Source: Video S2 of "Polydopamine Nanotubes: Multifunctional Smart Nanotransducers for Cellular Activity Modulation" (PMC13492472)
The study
The authors make hollow polydopamine nanotubes on a ZnO nanowire template that is then removed, characterise their physical properties, and test how cultured cells respond to them, alone or with near-infrared light or ultrasound.

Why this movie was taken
It is part of the ultrasound experiments. U87 MG human glioblastoma cells were incubated for 24 h with 50 µg/mL nanotubes, then loaded with the calcium dye Fluo-4 AM (green, brighter when intracellular calcium rises). Single-panel confocal time lapse, 10× objective. The methods give 30 min of imaging, one image every 10 s, with ultrasound (1 MHz, 1 W/cm², 10% duty cycle, 0.5 Hz bursts) starting 5 min into the recording and, according to a related protocol, ending at 25 min. The file has 302 frames, which does not match that interval, so time per frame is uncertain; no clock is printed. Scale bar 500 µm.

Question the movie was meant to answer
Does intracellular calcium in nanotube-treated cells change over the recording with ultrasound, and if so, when, in which cells and with what time course?

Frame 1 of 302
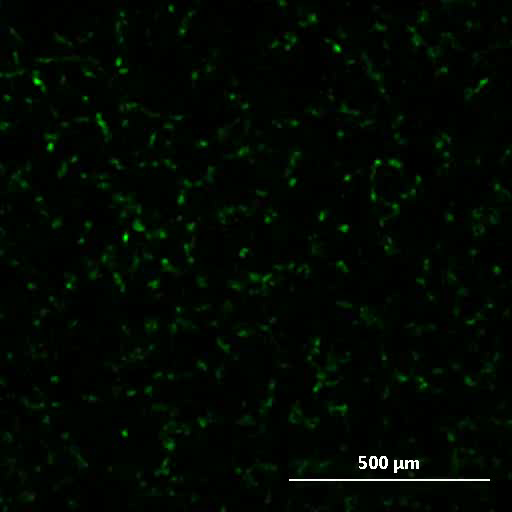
These are U87 MG glioblastoma cells, which hold cytosolic calcium near 100 nM against millimolar calcium outside and a large store in the endoplasmic reticulum. Membrane and ER pumps maintain that gradient, so opening channels in either membrane can raise calcium within seconds. The authors describe the nanotubes as piezoelectric, so the idea under test is that ultrasound deforms them, they develop local surface charge, and cells that have spent a day with them respond by letting calcium in or releasing it. Mechanical stress is another route: U87 cells carry functional Piezo1, a force-gated cation channel (PMC12400783). The nanotubes are unlabelled and cannot be located here.

By the stated protocol ultrasound has not yet begun, so this is the baseline. Most cells give weak Fluo-4 signal, as expected for low resting calcium, in compact bodies roughly 20 µm across and in longer, spindle-like streaks that are probably extended cells or cells lined up end to end. Some cells curve around an apparently empty patch, so the culture seems unevenly spread. A few cells are clearly brighter; they may have higher calcium, but Fluo-4 is not ratiometric, so more dye or a rounded, thicker body would look the same. One frame cannot show whether any cell is already signalling spontaneously.

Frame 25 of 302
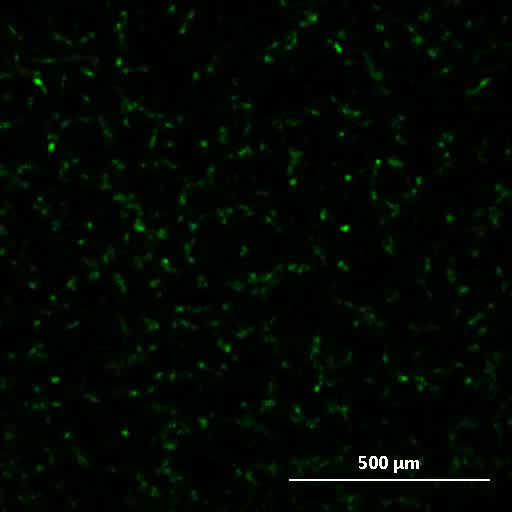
Calcium regulation settles toward a quiet steady state, with only a few cells changing. By the stated protocol, ultrasound has still not started at either plausible frame rate, so these changes belong to the baseline. Most cells keep their weak Fluo-4 signal, but about seven of some 335 cell bodies start raised and fade. Two in the upper left half of the culture fade most: an elongated one loses over half its signal within about seven frames, and a small compact one declines more slowly, to under a third by frame 25. Nearby bright cells hold their signal, which argues against general bleaching or focus drift.

These cells may have been caught in the falling phase of spontaneous calcium transients, with SERCA and plasma-membrane pumps clearing the rise; U87 cells are known from other work to oscillate when serum stimulates them (PMC6213908). They fade together from the first frame, however, and the recording with ultrasound but no nanotubes opens with a similar fade in a minority of cells, so recovery from handling is an equally good explanation. Neither cell's rise was recorded and no wave spreads. A later response must exceed this background to be attributed to ultrasound.

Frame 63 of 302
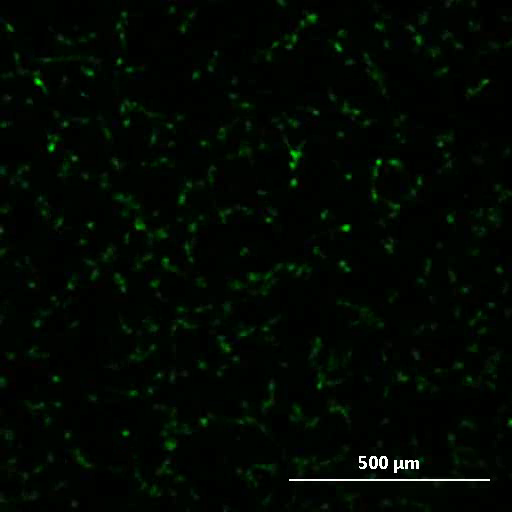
A few single cells raise cytosolic calcium briefly and separately, while the population stays near baseline. A compact cell toward the upper right jumps more than fourfold in Fluo-4 signal within one frame interval at frame 39 and is back by about 45, so the whole event takes roughly half a minute to a minute. A cell at the lower left edge flashes around frames 35 to 38, and one right of and below the centre around 45 to 50.

One branched cell, or pair of touching cells, just above the middle then undergoes a slower rise. Its signal is weak until about frame 50 and climbs by frame 59; by 63 the body and processes stand out, as expected if calcium rises through the whole cytosol. The round cell directly below barely changes, so the signal has not spread and a focus shift is unlikely.

By the stated protocol, ultrasound should have begun near frame 31 (10 s per frame) or frame 50 (about 6 s). No synchronous rise appears at either point, which argues against rapid channel opening across most cells. At 6 s per frame the early flashes precede ultrasound and show spontaneous excitability; at 10 s they follow it, so the movie cannot assign them.

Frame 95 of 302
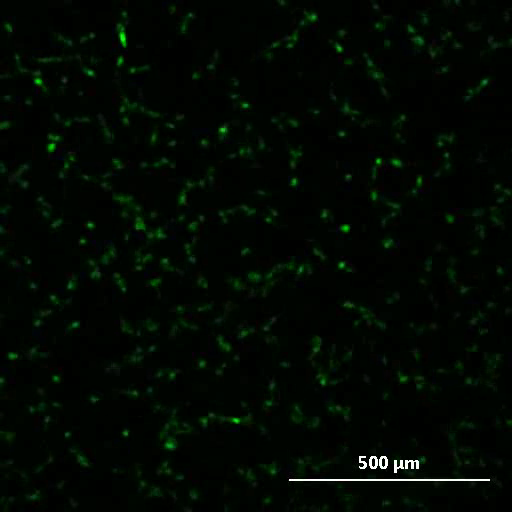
Calcium firing becomes more frequent across the culture, still one cell at a time. About a dozen cells rise sharply between frames 64 and 95, against four in the preceding stretch of similar length. Ultrasound should now be on under either timing; the increase would follow its start by about 2 to 8 minutes, too late for direct gating of channels in most cells but possible for a slower build-up of excitability. In the recording with ultrasound but no nanotubes, hardly any cell fires over the same frames, so ultrasound alone does not readily explain it.

The branched cell or cell pair completes its transient. Its Fluo-4 signal stays high through frame 74, drops by 79 and is near baseline by 84, roughly 2 to 4 minutes in all, which suggests that SERCA and plasma-membrane pumps cleared the load. A short elongated cell at the upper left peaks near frame 74 and recovers within about six frames. A compact cell near the right edge rises sevenfold in a single interval at frame 86 and loses most of it by 91. From frames 91 to 95 a spindle-shaped cell near the top, a compact cell in the upper middle and part of an extended cell lower down fire almost together. They lie over 300 µm apart with dim cells between, which argues against a spreading wave.

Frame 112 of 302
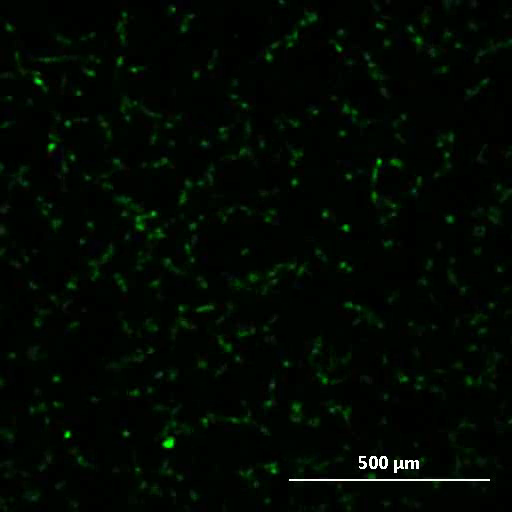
Individual cells keep taking turns with calcium rises, while the population shows no shared response. Of the three cells bright at frame 95, the compact upper-middle cell is back at baseline by about 102 and the spindle-shaped cell near the top has lost most of its Fluo-4 rise by 103. The extended lower cell clears more slowly, with about half its rise still present at 103 and most gone by 107. This supports reading them as transients cleared by SERCA and plasma-membrane pumps, at rates set by each cell.

New cells then activate in the lower half. One near the bottom edge climbs in two steps, the larger around frames 99 to 101, and falls back to a raised plateau, which fits an initial release followed by continued influx. A small compact cell at the lower left rises around frames 103 to 108 and stays bright. A cell in a cluster between them, already creeping upward since about 95, jumps at 111 to 112, too recently to call sustained. A compact cell between the last two does not change, which argues against a wave carried by gap junctions or released ATP. Ultrasound should still be on and reach all cells together, so any effect probably depends on each cell's excitability or nanotube load; spontaneous firing remains an alternative.

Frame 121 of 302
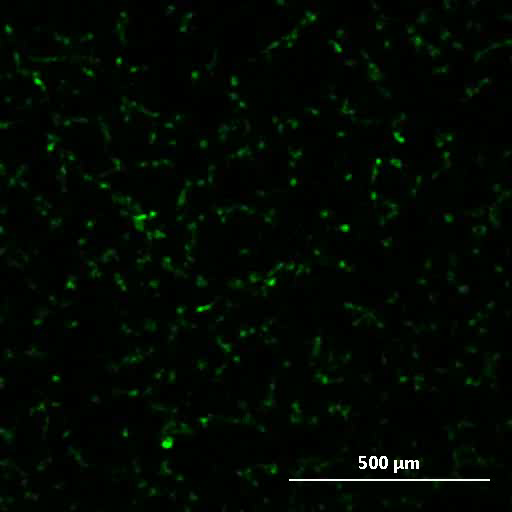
Calcium handling in one elongated cell, left of and below the culture's centre, shows a rapid entry phase and slower clearance. Its Fluo-4 signal jumps threefold within a single frame interval at frame 113, roughly 6 to 10 s, then declines gradually, remaining above its earlier level at frame 121. That asymmetry fits ER release or membrane channels opening briefly, followed by SERCA and plasma-membrane pumping; the dye cannot show which source supplied the calcium.

The small lower-left cell, sustained at the last note, is falling by frame 113 and near background by 121, so its rise was also transient. The bright cell in the nearby cluster stays high, consistent with continued influx or slow clearance, although injury is possible.

Cells in the branched cluster left of centre raise calcium in steps: two touching bodies brighten modestly by frame 113, a cell at the cluster's upper end fires at 118, and the first pair rises again by 121. By 121 one cell near the centre and a curved cell at the upper right are also brighter. These activations are scattered and most cells remain dim, so ultrasound still evokes no synchronous rise, although firing remains more frequent than in the first 75 frames.

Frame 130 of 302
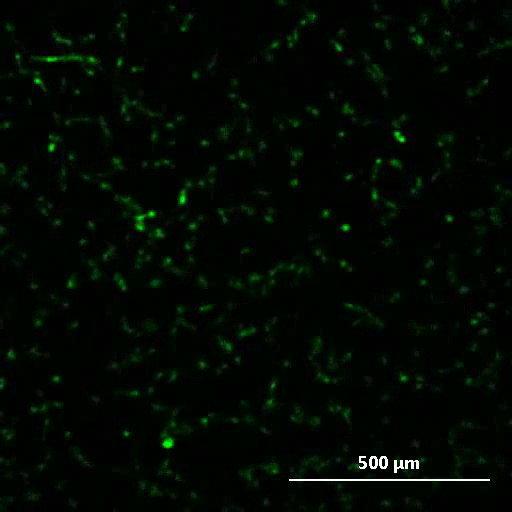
The long, thin cell at the upper left, or a row of cells joined end to end, undergoes a calcium rise along almost its whole length of roughly 150 µm. Its Fluo-4 signal is faint through frame 126 and strong at several points along it by frame 127, within one frame interval, and still high at 130. Buffered calcium diffusing from one end would be too slow to cover that distance in 6 to 10 s, so regenerative ER release or influx at many sites is more likely. If several cells are joined, gap junctions or ATP could have recruited them locally.

A compact cell right of the branched cluster warms slightly from frame 123, then jumps by 129. The elongated cell that fired at frame 113 is near baseline, and the cell near the centre also recovers, consistent with pump clearance. The branched cluster, the curved upper-right cell and the bright lower cell stay raised. Ultrasound should be on, yet most cells remain dim and activation times still differ.

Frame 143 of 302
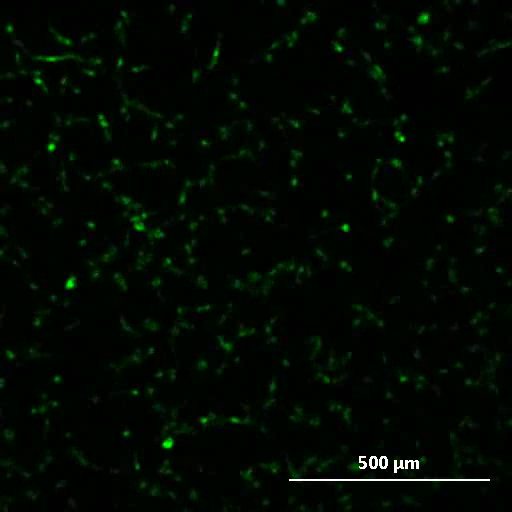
Calcium signalling stays mosaic, with some cells clearing their load as others fire. The compact cell right of the branched cluster loses most of its Fluo-4 rise by frame 137, and the cluster and the curved upper-right cell also decline, consistent with SERCA and plasma-membrane pumping. The long upper-left cell stays raised at its outer end, but toward the centre it fades sooner. That means clearance differs along it and slightly favours several joined cells over one.

A cell near the upper right peaks around frames 137 to 141. The elongated upper-left cell that faded at the very start of the recording rises again from about 135 and peaks at 141, so it kept its calcium stores and can be re-excited. At frames 142 to 143 three cells more than 500 µm apart brighten, and the extended lower cell that fired near frame 93 fires again at 142. At the present pace of about one new rise every two frames, such a coincidence is expected occasionally by chance, so it does not need a shared trigger. The bright lower cell has remained high since frame 112, about 3 to 5 minutes, suggesting sustained influx, impaired clearance or injury.

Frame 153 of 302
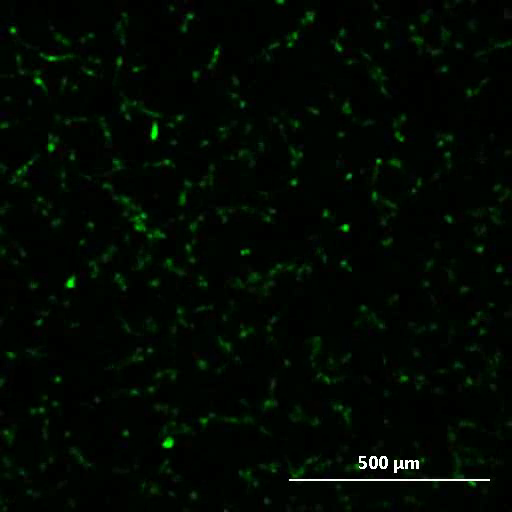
Single cells still fire one at a time, and their recoveries differ in speed. A short elongated cell, about 50 µm long, in the upper left half of the culture is dim until frame 151 and bright along its whole body by 153, so calcium entered its cytosol within two frame intervals (12 to 20 s), as expected for brief ER release or channel opening. A thin cell near the left edge brightens at about the same time, but it lies over 300 µm away and cells between stay dim, which does not suggest a wave.

A compact cell near the centre rises by frame 148 and holds. The cell near the top right clears within about four frames, after 146, so its pumps work quickly. The bright lower cell remains high, still consistent with sustained influx or injury.

At 10 s per frame, ultrasound would end near frame 151; at 6 s it continues to about 250. No population-wide change marks frame 151, so the activity cannot resolve which timing is right.

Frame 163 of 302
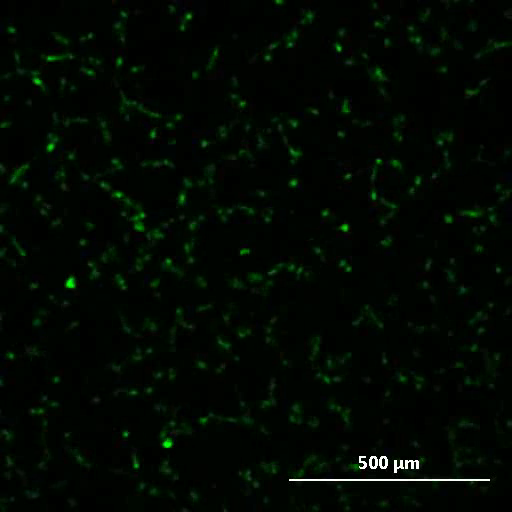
The short elongated cell that fired by frame 153 now completes its transient, and its neighbour may have responded to it. Its Fluo-4 signal holds through frame 156, falls from 158 and leaves only a small, dim remnant by 163. The event lasts about 1 to 2 minutes, with a fast rise and slower fall that fit brief release or influx followed by SERCA and plasma-membrane clearance.

The long cell beside it brightens around frame 158 at the end closest to it, then fades by 161 to 163. That delay and position could reflect local ATP or gap-junction signalling, but one pair cannot exclude coincidence, and the event spreads no further.

Elsewhere, an elongated cell near the right edge rises between frames 158 and 160 and is weakening by 163, and a small cell near the bright lower cell is newly raised at 163. The bright lower cell itself stays high. Scattered firing therefore continues past frame 151; if ultrasound ended there, this activity does not stop promptly with it.

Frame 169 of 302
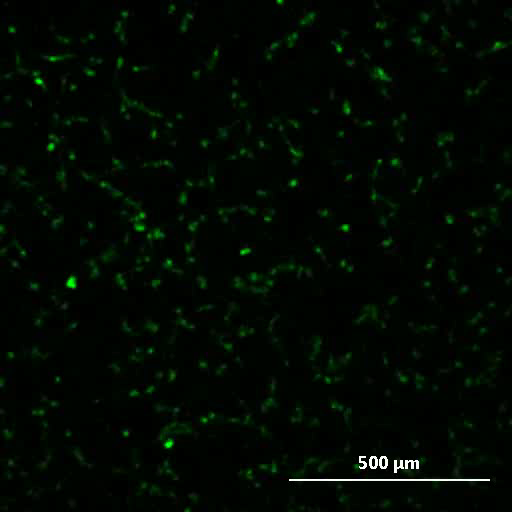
Clearance and new firing balance over this short interval, so the share of cells with raised calcium stays near one in six. The small cell near the bright lower cell, newly raised at frame 163, has lost most of its Fluo-4 signal by 166. That is one of the briefest events so far, fitting a short calcium pulse that the pumps remove quickly, although a small movement out of focus could look the same. A cell at the upper end of the branched cluster, raised from about 155, also recovers by 166. The elongated cell near the right edge and another near the left edge fade by 169, so the right-edge event was probably a transient.

The bright lower cell stays high, and a curved cell touching it becomes modestly brighter from frame 164. ATP or gap-junction signalling from the loaded cell could cause this, but the change is weak and goes no further. By 169 two cells near the upper right are also beginning to rise; one of them already peaked around 139.

If ultrasound ended near frame 151, raised calcium has not subsided two to three minutes later, so it would not depend moment by moment on the stimulus.

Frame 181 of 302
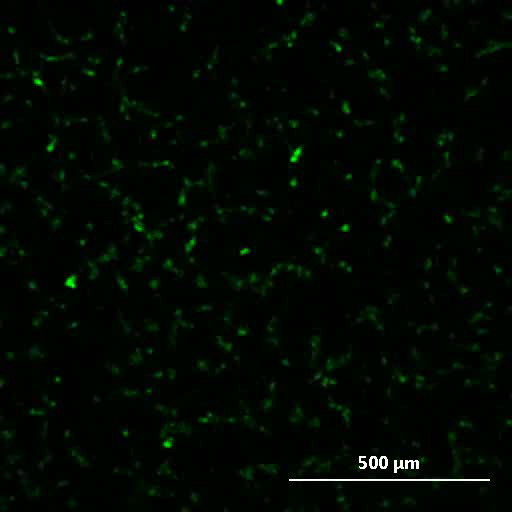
The branched cell, or pair of touching cells, just above the middle of the culture fires again, so it survived its first transient and can be re-excited. Its Fluo-4 signal stays low through frame 179 and is strong in the body by 181, while the round cell directly below barely changes. About 12 to 20 minutes separate the two rises, enough time for SERCA to refill the ER. Repeat firing suggests that this cell is unusually excitable, perhaps through its own IP3 signalling or its nanotube load.

An upper-right cell that peaked around frame 139 also fires again, highest near 172 and recovering over several frames. A neighbour nearer the edge stays raised until about 180, and a cell just below the centre is bright from 171 to 175. The first and last lie roughly 600 µm apart with dim cells between, so coincidence remains likely.

The bright lower cell finally weakens, as does the curved cell touching it. Slow calcium clearance would explain this and makes lasting injury less likely, but dye leakage could look similar. No population-wide rise appears.

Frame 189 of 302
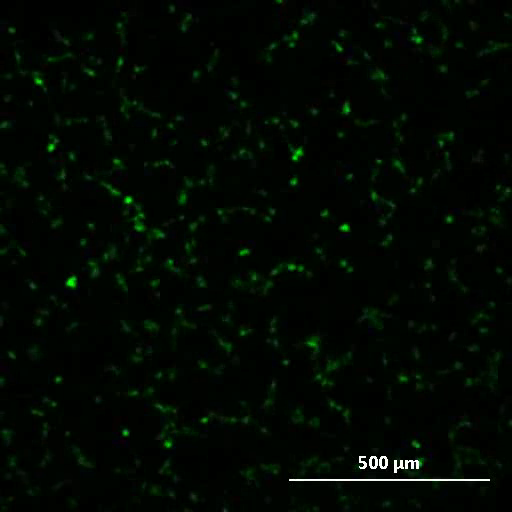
Neighbouring cells in the branched cluster left of centre raise calcium in close succession, a possible case of local cell-to-cell signalling. An elongated cell at its upper end gains Fluo-4 signal gradually from about frame 182, a compact cell roughly 60 µm away jumps between 184 and 186, and a cell about 110 µm further along peaks at 186 and weakens by 188. Gap junctions or released ATP could link them, but the cells between change little and the sequence stops there. With new rises appearing about every second frame somewhere in the culture, some neighbours will fire close together by chance, so coupling is only a guess. This is probably the cluster that fired from about frame 113.

The branched cell or cell pair above the middle stays raised, declining only modestly, so its second transient is also slow to clear. Isolated cells at the upper right and near the scale bar, and part of the curved row near the centre, also brighten at different times. Firing continues at much the same pace as over the previous hundred frames. At 10 s per frame, ultrasound would have stopped about six minutes ago.

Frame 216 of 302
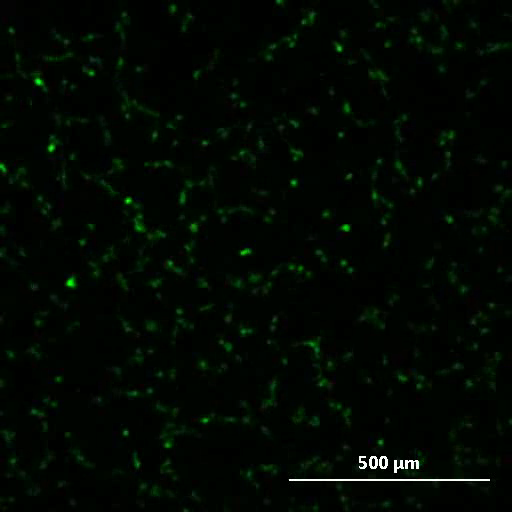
The branched cell, or pair of touching cells, just above the middle completes its second transient. Its Fluo-4 signal declines steadily, to about half its peak by frame 198 and close to baseline by 207, with the round cell below still little changed. Both rises in this cell lasted roughly 20 to 25 frames, or 2 to 4 minutes. That similarity suggests an intact, reproducible cycle of release or influx followed by SERCA and plasma-membrane clearance, rather than membrane damage.

Shorter events continue elsewhere. A cell near the upper left border jumps at frame 195 and clears by about 208, and a cell near the scale bar peaks at 196. The short elongated cell that fired at frame 152 fires again at 201, recovering in about six frames, and a compact cell about 240 µm away is bright only from 202 to 204. Cells between them stay dim, so a wave is unlikely. In the branched cluster, the elongated cell recovers by 216 while its compact neighbour stays raised, so clearance is not coordinated even if firing was. A cell at the left edge is newly bright by 216. After about frame 202 new rises become noticeably fewer. The population still shows no shared rise.

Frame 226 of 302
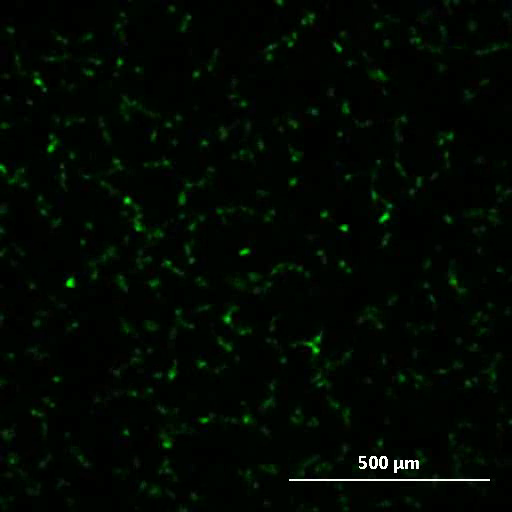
Several separate cells below the centre and to its right fire within about five frames, a modest cluster of activity after a quieter stretch rather than a population response. An elongated cell in the lower left half gains Fluo-4 signal by frame 222. A curved cell roughly 200 µm away and a three-armed cell, or touching cells, about 360 µm away both rise between 222 and 226. The arms brighten with the body, as expected if calcium rises through the whole cytosol. A short cell to the upper right of these jumps only between 224 and 226, and a cell near the right edge had already jumped at 220.

Because the near and far cells rise almost together and many cells between stay dim, a single wave of released ATP or gap-junction signalling is unlikely; coincidence or a shared trigger remains possible. The elongated cell is already weakening by 226, while the others near the centre are still raised.

At about 6 s per frame ultrasound is still on; at 10 s it ended over 12 minutes ago, and this firing would not need continuing stimulation.

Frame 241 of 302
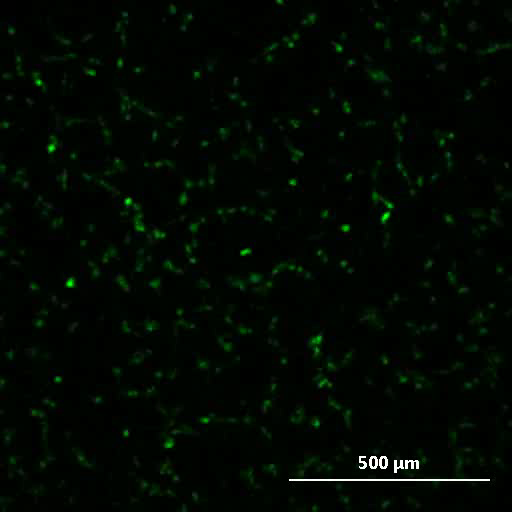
The short cell right of and slightly above the centre, which jumped by frame 226, fires a second time, the fastest repeat seen so far. Its Fluo-4 signal falls to about a third of its rise by 233 and is back at full height from 234 to 241, while the compact cell about 100 µm away stays steady, so a focus shift is unlikely. A repeat about 9 frames after the first jump (0.9 to 1.5 minutes) would fit IP3-driven calcium oscillation, in which ER release stops and restarts; in U87 cells from other work, serum-evoked oscillations depend little on calcium influx (PMC6213908). Intermittent influx could do the same. A cell touching it brightens from about 237, after its neighbour's second jump, so local ATP or gap-junction signalling is possible for this pair.

The cells that fired around frames 220 to 226 recover at their own rates. The elongated cell is dim by 229 and the curved cell by about 236. The three-armed structure splits in behaviour: its lower part recovers by about 240, while its upper part stays raised at 241, so it is probably two or more touching cells. A cell toward the right edge jumps at 227 and fades by 236. Staggered recovery again indicates cell-by-cell control, without a population rise.

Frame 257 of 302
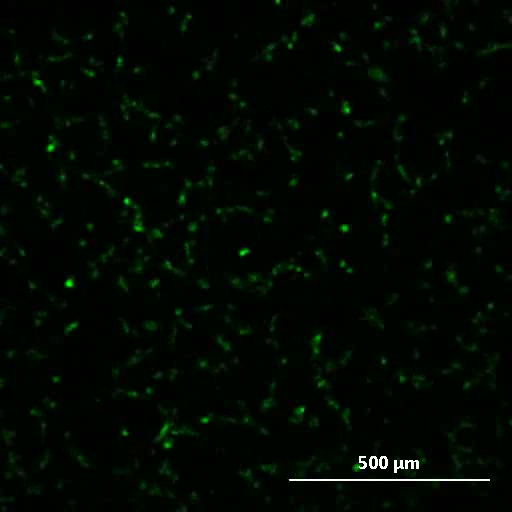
The short cell right of and slightly above the centre ends its second transient, holding its Fluo-4 signal through frame 246, weakening at 249 and approaching baseline only by about 254. This rise lasted about 15 to 20 frames, longer than its first, and no third follows by 257. Irregular spacing and duration make intermittent ER release or influx more likely than a regular IP3 oscillator. The cell touching it fades over the same frames.

Other cells take over. The curved cell at the lower left that touches the once-bright lower cell, and brightened modestly around 164, rises more strongly from about frame 250 and is still raised at 257. A spindle-shaped cell nearer the left edge appears between 252 and 254, and a compact cell below the centre between 254 and 257. They lie over 300 µm apart with dim cells between, which does not suggest a wave.

If frames are 6 s apart, ultrasound should have stopped near frame 250. Neither candidate stop, 151 or 250, shows an abrupt drop. Since about frame 200, however, new sharp rises have come at roughly half their earlier pace, a decline that falls between the two candidate stops. It could reflect loss of drive, adaptation or store depletion.

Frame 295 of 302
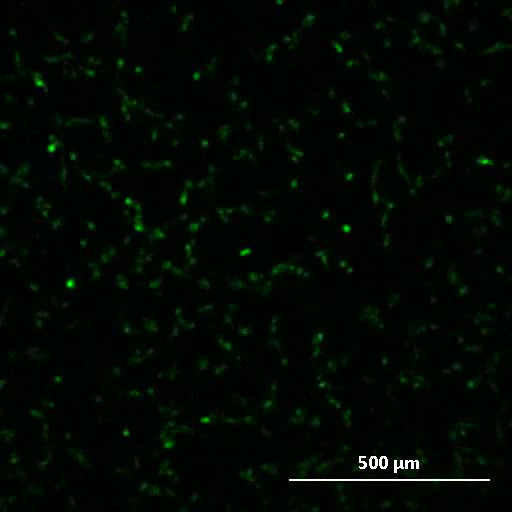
The cells keep firing singly after ultrasound should have ended under either candidate timing, so these late calcium rises do not need ongoing stimulation. The three cells active at frame 257 recover: the spindle-shaped cell by 264, the curved lower-left cell by about 267, and the compact cell below the centre by 271, consistent with SERCA and plasma-membrane pumping. The upper part of the three-armed structure, raised since about 223, steps down only at 277. Bright compact cells elsewhere hold their signal, so bleaching does not explain this.

New rises are scattered. The upper-right cell that fired around 139 and 172 fires again, peaking at 267 and recovering by about 274. A thin cell above the centre jumps at 269 and clears within about five frames; a small cell in the curved row to its right rises more weakly over the same period, about 450 µm away with dim cells between. A cell near the top right peaks around 281 and one near the right edge jumps at 293. The elongated upper-left cell that was fading at the start and fired at 141 rises again from about 285, peaking at 291.

New rises remain about twice as frequent as in the first 75 frames, but fewer cells are raised than at mid-recording, and no synchronous population response appears.

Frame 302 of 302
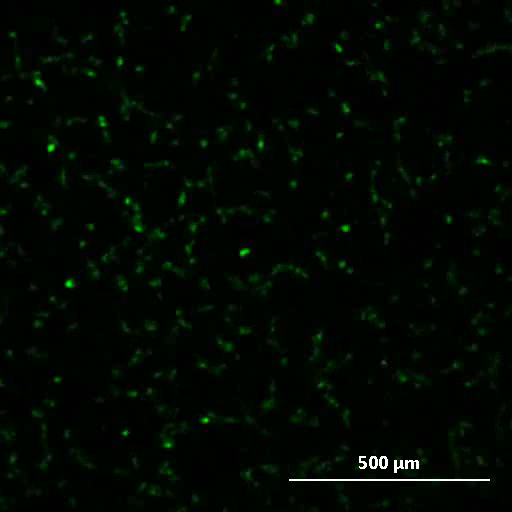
Single-cell calcium rises continue to the last frame. The cell near the right edge, raised at frame 295, declines only slightly and unevenly and is still clearly bright at 302, so its clearance is slow and its recovery is not recorded. The elongated upper-left cell, on its third rise, dips around 294 and climbs again by 301, as intermittent release or influx would produce. A narrow cell above the centre brightens from about frame 299 and is still rising at 302.

Several bright compact cells have held their signal since the first frame, as expected if they carry more dye or are rounded. Others, including one at the left and one near the centre, became bright in a single step around frames 142 to 147 and never recovered, which fits sustained calcium entry or injury better than dye loading. Over the whole movie, calcium changes cell by cell, with transients of seconds to minutes and no common onset or stop. Firing is sparse at first, several times more frequent from about frame 75 to 200, and intermediate afterwards. Ultrasound alone, in the companion recording, leaves cells nearly silent, so nanotubes probably raise firing in a subset of cells; whether ultrasound is needed for that cannot be told without nanotubes alone.

